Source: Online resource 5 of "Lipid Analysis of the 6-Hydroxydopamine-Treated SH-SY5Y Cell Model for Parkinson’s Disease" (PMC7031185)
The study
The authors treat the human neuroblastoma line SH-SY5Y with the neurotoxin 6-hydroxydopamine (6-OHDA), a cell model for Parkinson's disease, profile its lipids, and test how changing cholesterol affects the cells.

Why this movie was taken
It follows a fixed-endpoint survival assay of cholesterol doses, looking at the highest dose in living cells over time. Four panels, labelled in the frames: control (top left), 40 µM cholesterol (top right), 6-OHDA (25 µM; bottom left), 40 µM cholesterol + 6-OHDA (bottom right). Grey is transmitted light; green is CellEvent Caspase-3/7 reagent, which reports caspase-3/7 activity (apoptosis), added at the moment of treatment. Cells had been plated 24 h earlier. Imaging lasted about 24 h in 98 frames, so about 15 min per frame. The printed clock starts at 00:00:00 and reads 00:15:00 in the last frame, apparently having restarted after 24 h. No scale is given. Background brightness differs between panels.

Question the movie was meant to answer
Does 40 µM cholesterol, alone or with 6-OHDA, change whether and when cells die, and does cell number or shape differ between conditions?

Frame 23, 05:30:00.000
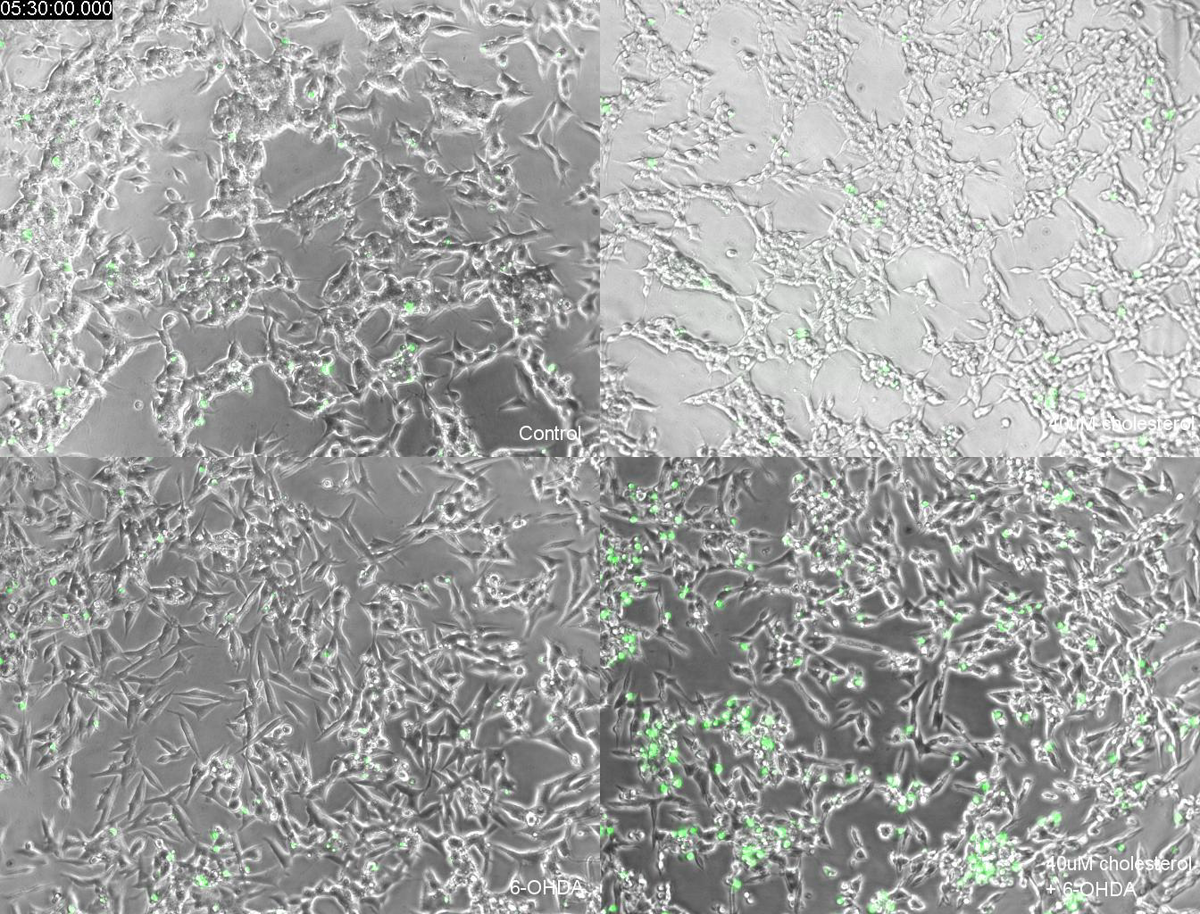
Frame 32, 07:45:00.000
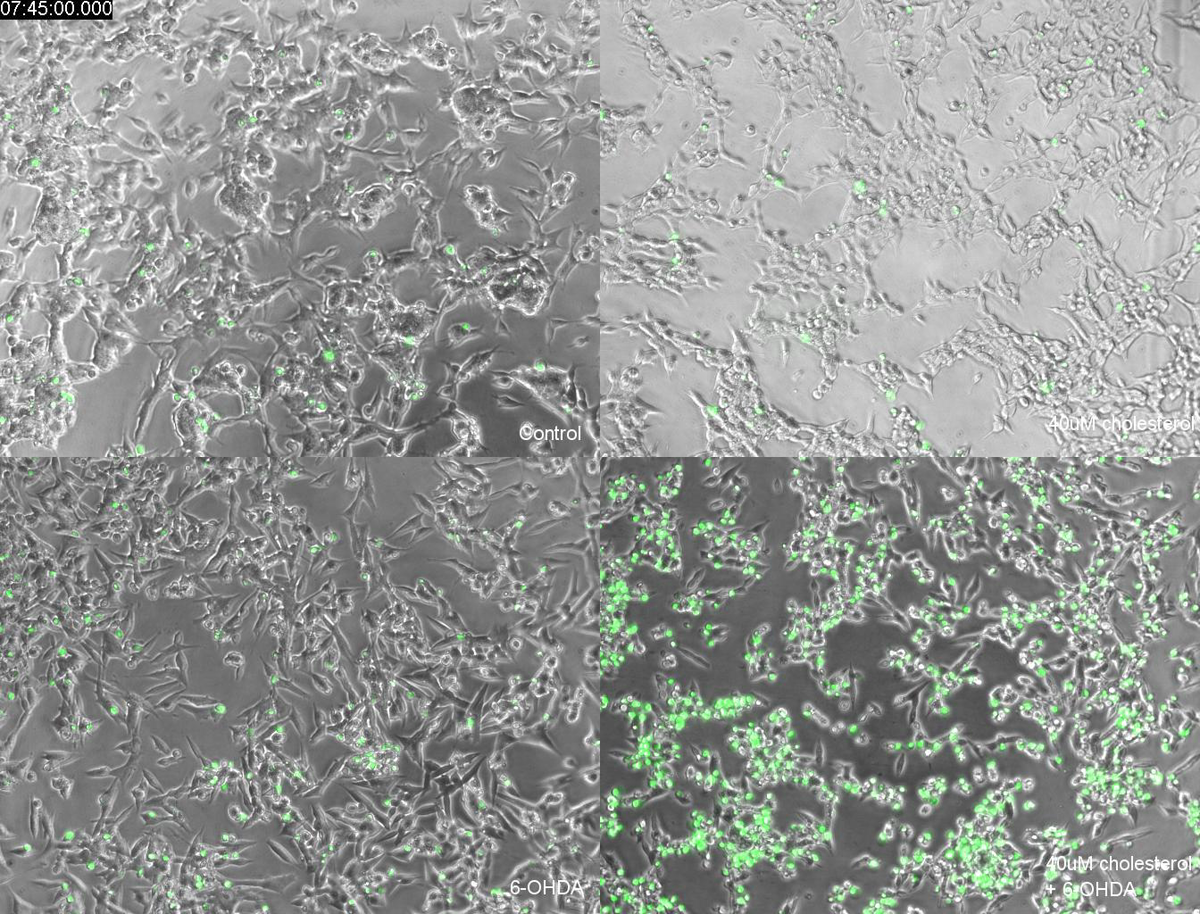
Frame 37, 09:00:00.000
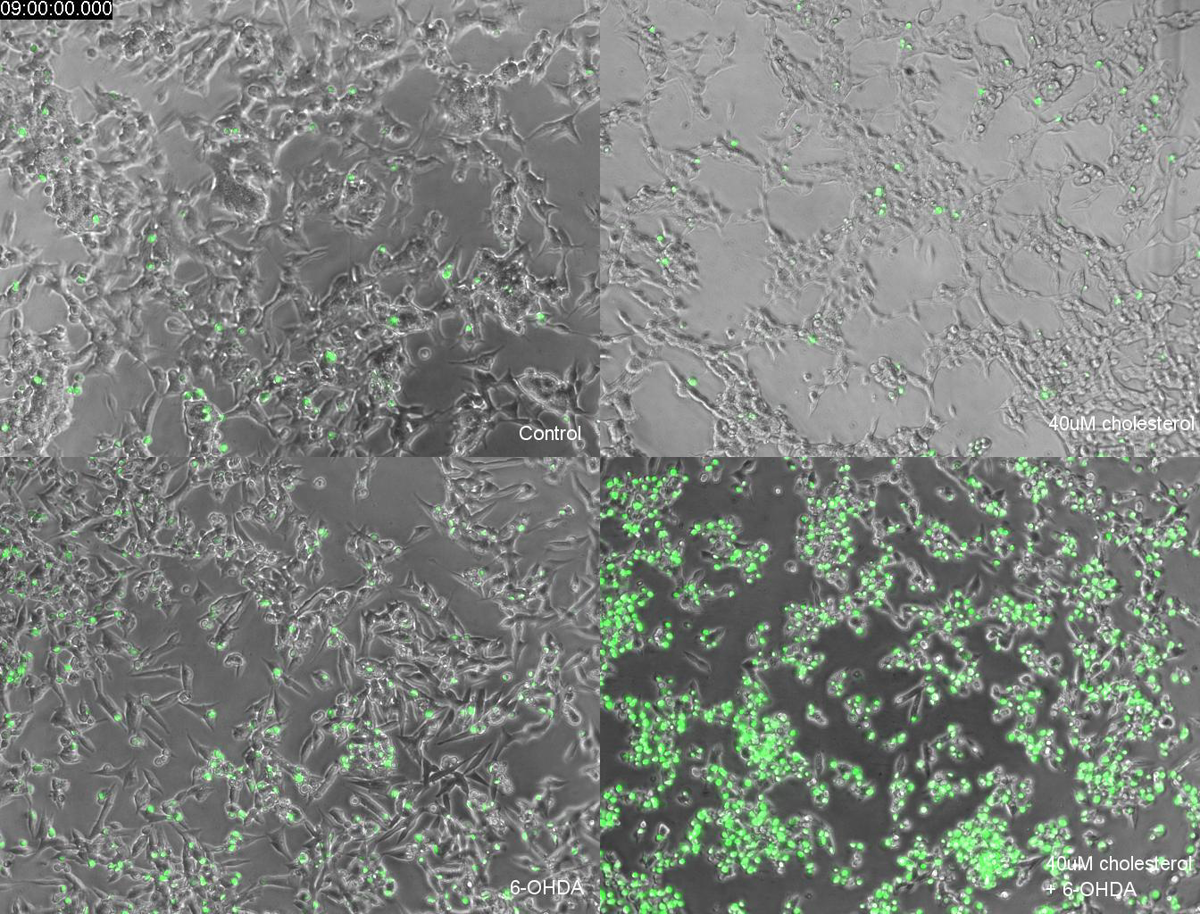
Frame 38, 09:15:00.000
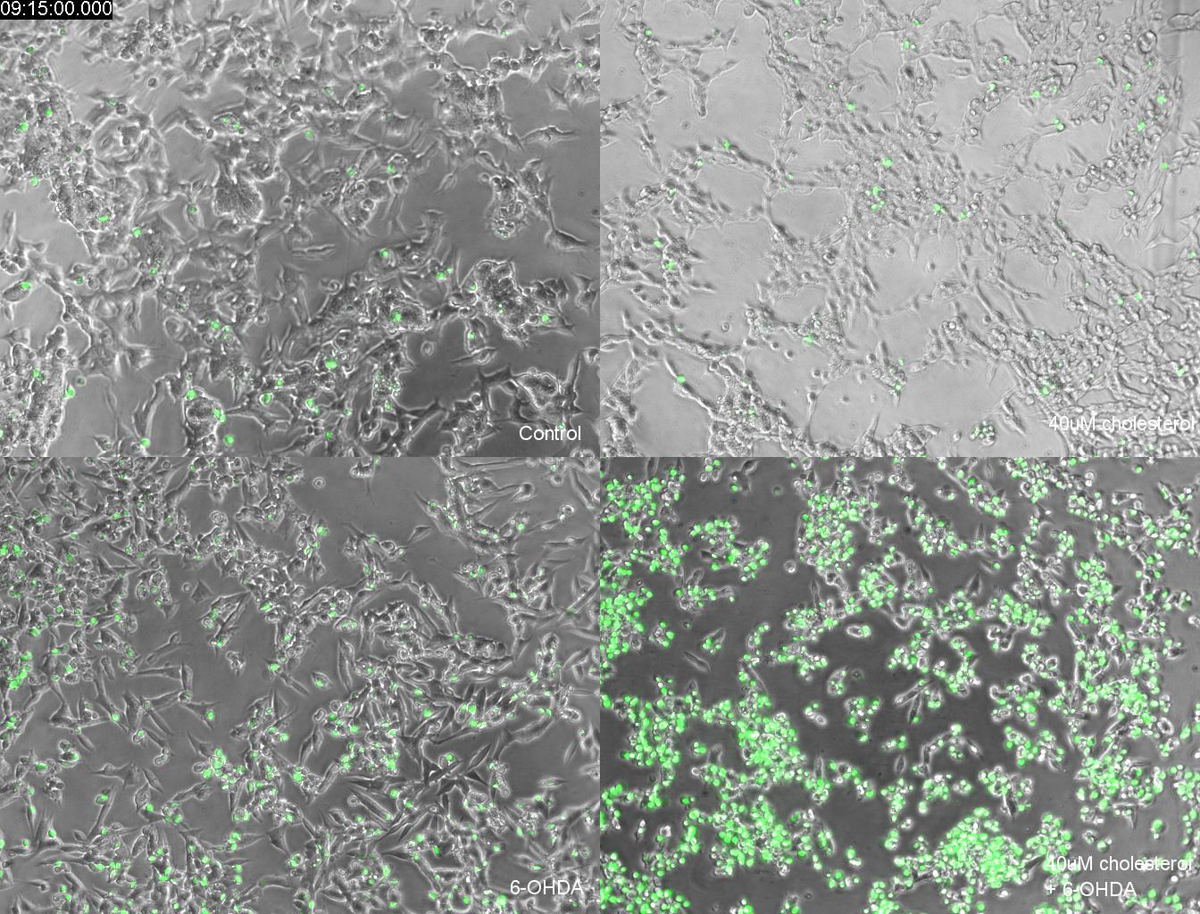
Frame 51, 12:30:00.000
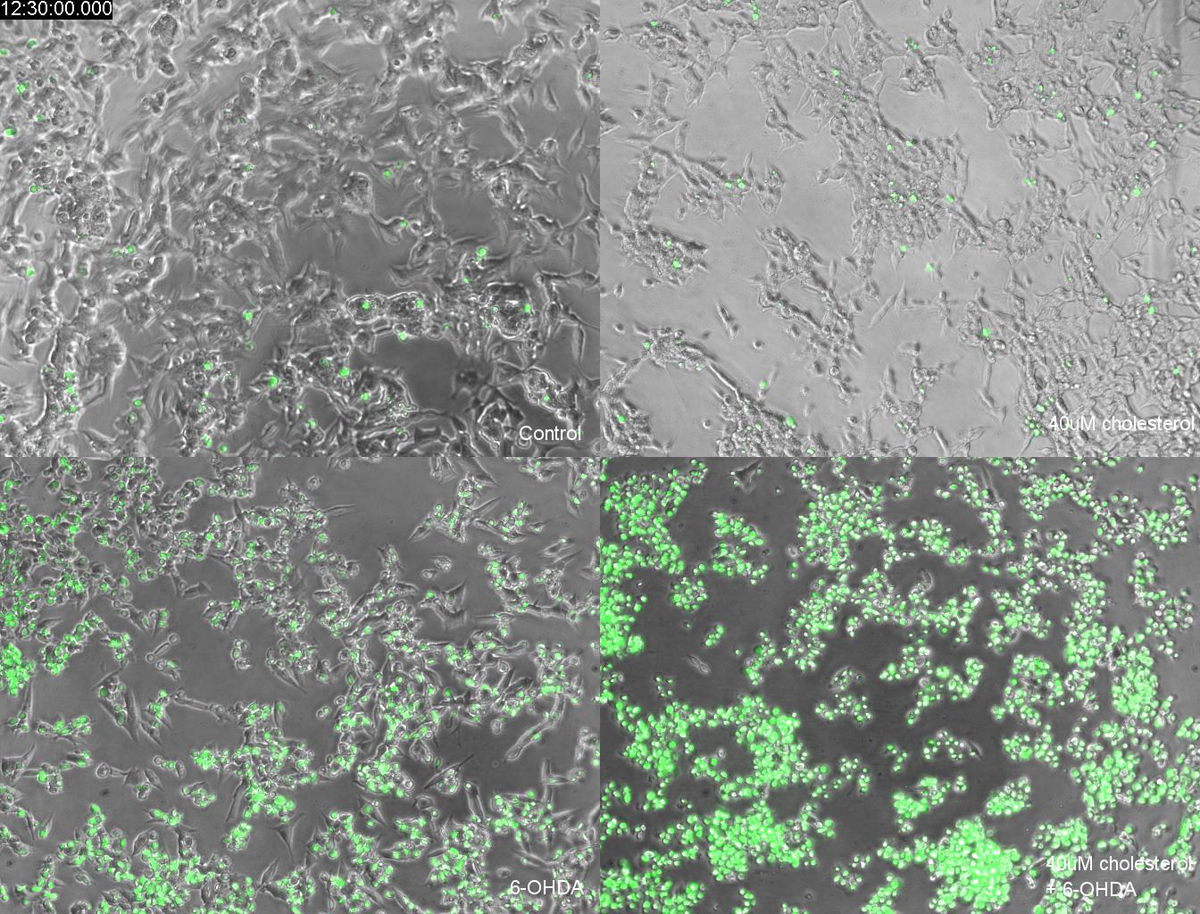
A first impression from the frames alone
Crowded cells enter apoptosis before isolated spread cells. Seen: with combined treatment the first numerous positives fill crowded patches while elongated cells in gaps stay negative. The toxin-only wave also starts mainly in denser clusters, and some pointed gap cells outlast the wave. Established: a fixed amount of oxidant is shared by more cells at high density, and cells jointly remove peroxide, so crowding is often expected to protect. Inference: the reverse order could reflect local death-promoting exchange between touching cells, weaker adhesion signalling in piled cells, differences in cell-cycle or transporter state, or pre-existing stress in mounds. Piled nuclei could also simply be easier to detect as a group.

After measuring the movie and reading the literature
Crowded cells die first mostly by headcount
In one movie of toxin-treated nerve-like cells, crowded patches light up with the death signal first mainly because more cells sit there; per cell, crowded and open areas reach the halfway point at about the same time, with at most a small early lead for crowded cells when cholesterol is added.

The test this finding needs most, each cell's hazard against its counted neighbours, cannot be run on this movie because piled cells are not separable. A substitute was run, and part of it goes against my reading: with cholesterol plus 6-OHDA, early new deaths per remaining cell were slightly higher in crowded spots at all four area sizes (1.09-1.28 per step of crowding, after allowing for position), clearly so only at the smallest. In an earlier scan 30 of 36 settings leaned the same way.

What is seen: SH-SY5Y cells grow as mounds with spindle cells between. Under combined treatment the caspase signal first becomes conspicuous in several mounds at about 4-6 h while many spindle cells are dark; 6-OHDA alone looks similar later. The first reader described this faithfully.

Most of it is headcount. The crowded third of the field held 44% of nuclei and 36-49% of early positives under combined treatment, and 49% and 47-55% with 6-OHDA alone. Crowded and open areas reached half-positive within about half a frame of each other in both panels, limits about 40-65 min either way. Simulated leads were recovered but shrunken, so a lead of an hour or less could hide. The early excess under combined treatment was gone by mid-wave (0.94-1.08), and with 6-OHDA alone none of 20 tests excluded equality, although its smallest-area values all lay above one.

Place matters too. Four mounds reached 25% at frames 20-24, but two similarly dense regions only at 28, like the gaps at 25-29. All eight gap groups followed under combined treatment turned positive at frames 25-33, seven before the panel's midpoint, though these are first cells of small groups and so biased early. With 6-OHDA alone the picture is mixed: about half of 14 were seen to turn positive, several were lost, and one stayed negative to frame 63, so the remark that some gap cells outlast the wave stands.

What is untested: any cause. Contact signalling, adhesion, cell cycle and prior stress cannot be separated here. Contact-borne oxidative death is known after focal injury in endothelium, and high density protects liver cancer cells from another form of death; neither is this case. The paper reports only earlier death with cholesterol plus 6-OHDA, and none of the figures opened plots death against density.

My verdict covers two fields in one movie: a general "crowded cells die first" is not shown; a small early lead with cholesterol remains possible at about one in four.

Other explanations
(a) Small real early lead (under about 1 h, first fifth of deaths) of crowded or piled cells with cholesterol+6-OHDA. For: early hazard ratio 1.09-1.28 surviving adjustment for position, 20% lead of 1.7 frames. Against: 3 of 4 tile sizes include 1, gone by mid-wave, two equally dense regions lag. 0.3.
(b) Regional gradient unrelated to crowding. For: CO earlier at left (rho up to -0.39), mounds of similar density differ by 4-8 frames at 25%. Against: adjusting for position barely changes the texture effect (1.30 to 1.28 at 25 px), so the gradient adds to the pattern but does not explain (a). Contributor, 0.4.
(c) Dying cells already on mounds. For: OH baseline per-cell ratio mostly 1.3-2.4; control positives also look clumped by eye. Against: CO baseline ratio about 1. Contributor in OH, 0.3.
(d) Death signals passing between touching cells. For: known after focal oxidative injury elsewhere. Against: no rising hazard in crowded tiles as the wave proceeds; it falls. Not tested directly, 0.05.
(e) Crowding protects. For: OH crowded tiles trail late (ratio 0.78, CI 0.64-0.93 at frame 53); high density protects in another death mode. Against: hazard ratios in OH do not fall below 1 consistently, and missing gap survivors mimic it. 0.1.

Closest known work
PMC3402439 (opened by keyword), nearest on contact: a focal oxidative insult spreads through gap junctions in endothelial monolayers and kills neighbours. Same: oxidative apoptosis, time-lapse. Different: focal insult, junctions manipulated; here the toxin is uniform and contact was not tested.
PMC8717939 (opened by keyword), nearest on density: hepatocellular carcinoma cells at high seeding density resist RSL3 ferroptosis through YAP. Same: density against death. Different: opposite direction, other death mode, other cells, whole-well density.
PMC7031185 (source, opened): same movie, nothing on density.
PMC4496347 (abstract only): bystander apoptosis after focal photodynamic injury. PMC4461398 (abstract only): caspase-activation threshold behind fractional killing.
Searches on 6-OHDA with density and SH-SY5Y seeding density returned no local-density timing study. What would be left as new is only the small early lead in rival (a), unproven.

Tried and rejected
Binning by plateau count gave crowded areas an equal or later schedule, but regression to the mean biases that, so a pre-wave texture measure replaced it. The new-positive ratio was a weak detector in simulation (2-frame lead gives 0.97, 6-frame 1.47), so lag and then a position-adjusted hazard model were used. My first draft dismissed the early CO excess as grid noise; the hazard model at 25 px did not allow that, so the claim was narrowed and the probability of a small lead raised. Not run: per-cell segmentation in mounds (cells not resolvable), blockers, micropatterns (need new experiments). Hand-followed gap cells are a small, unblinded, non-random set.

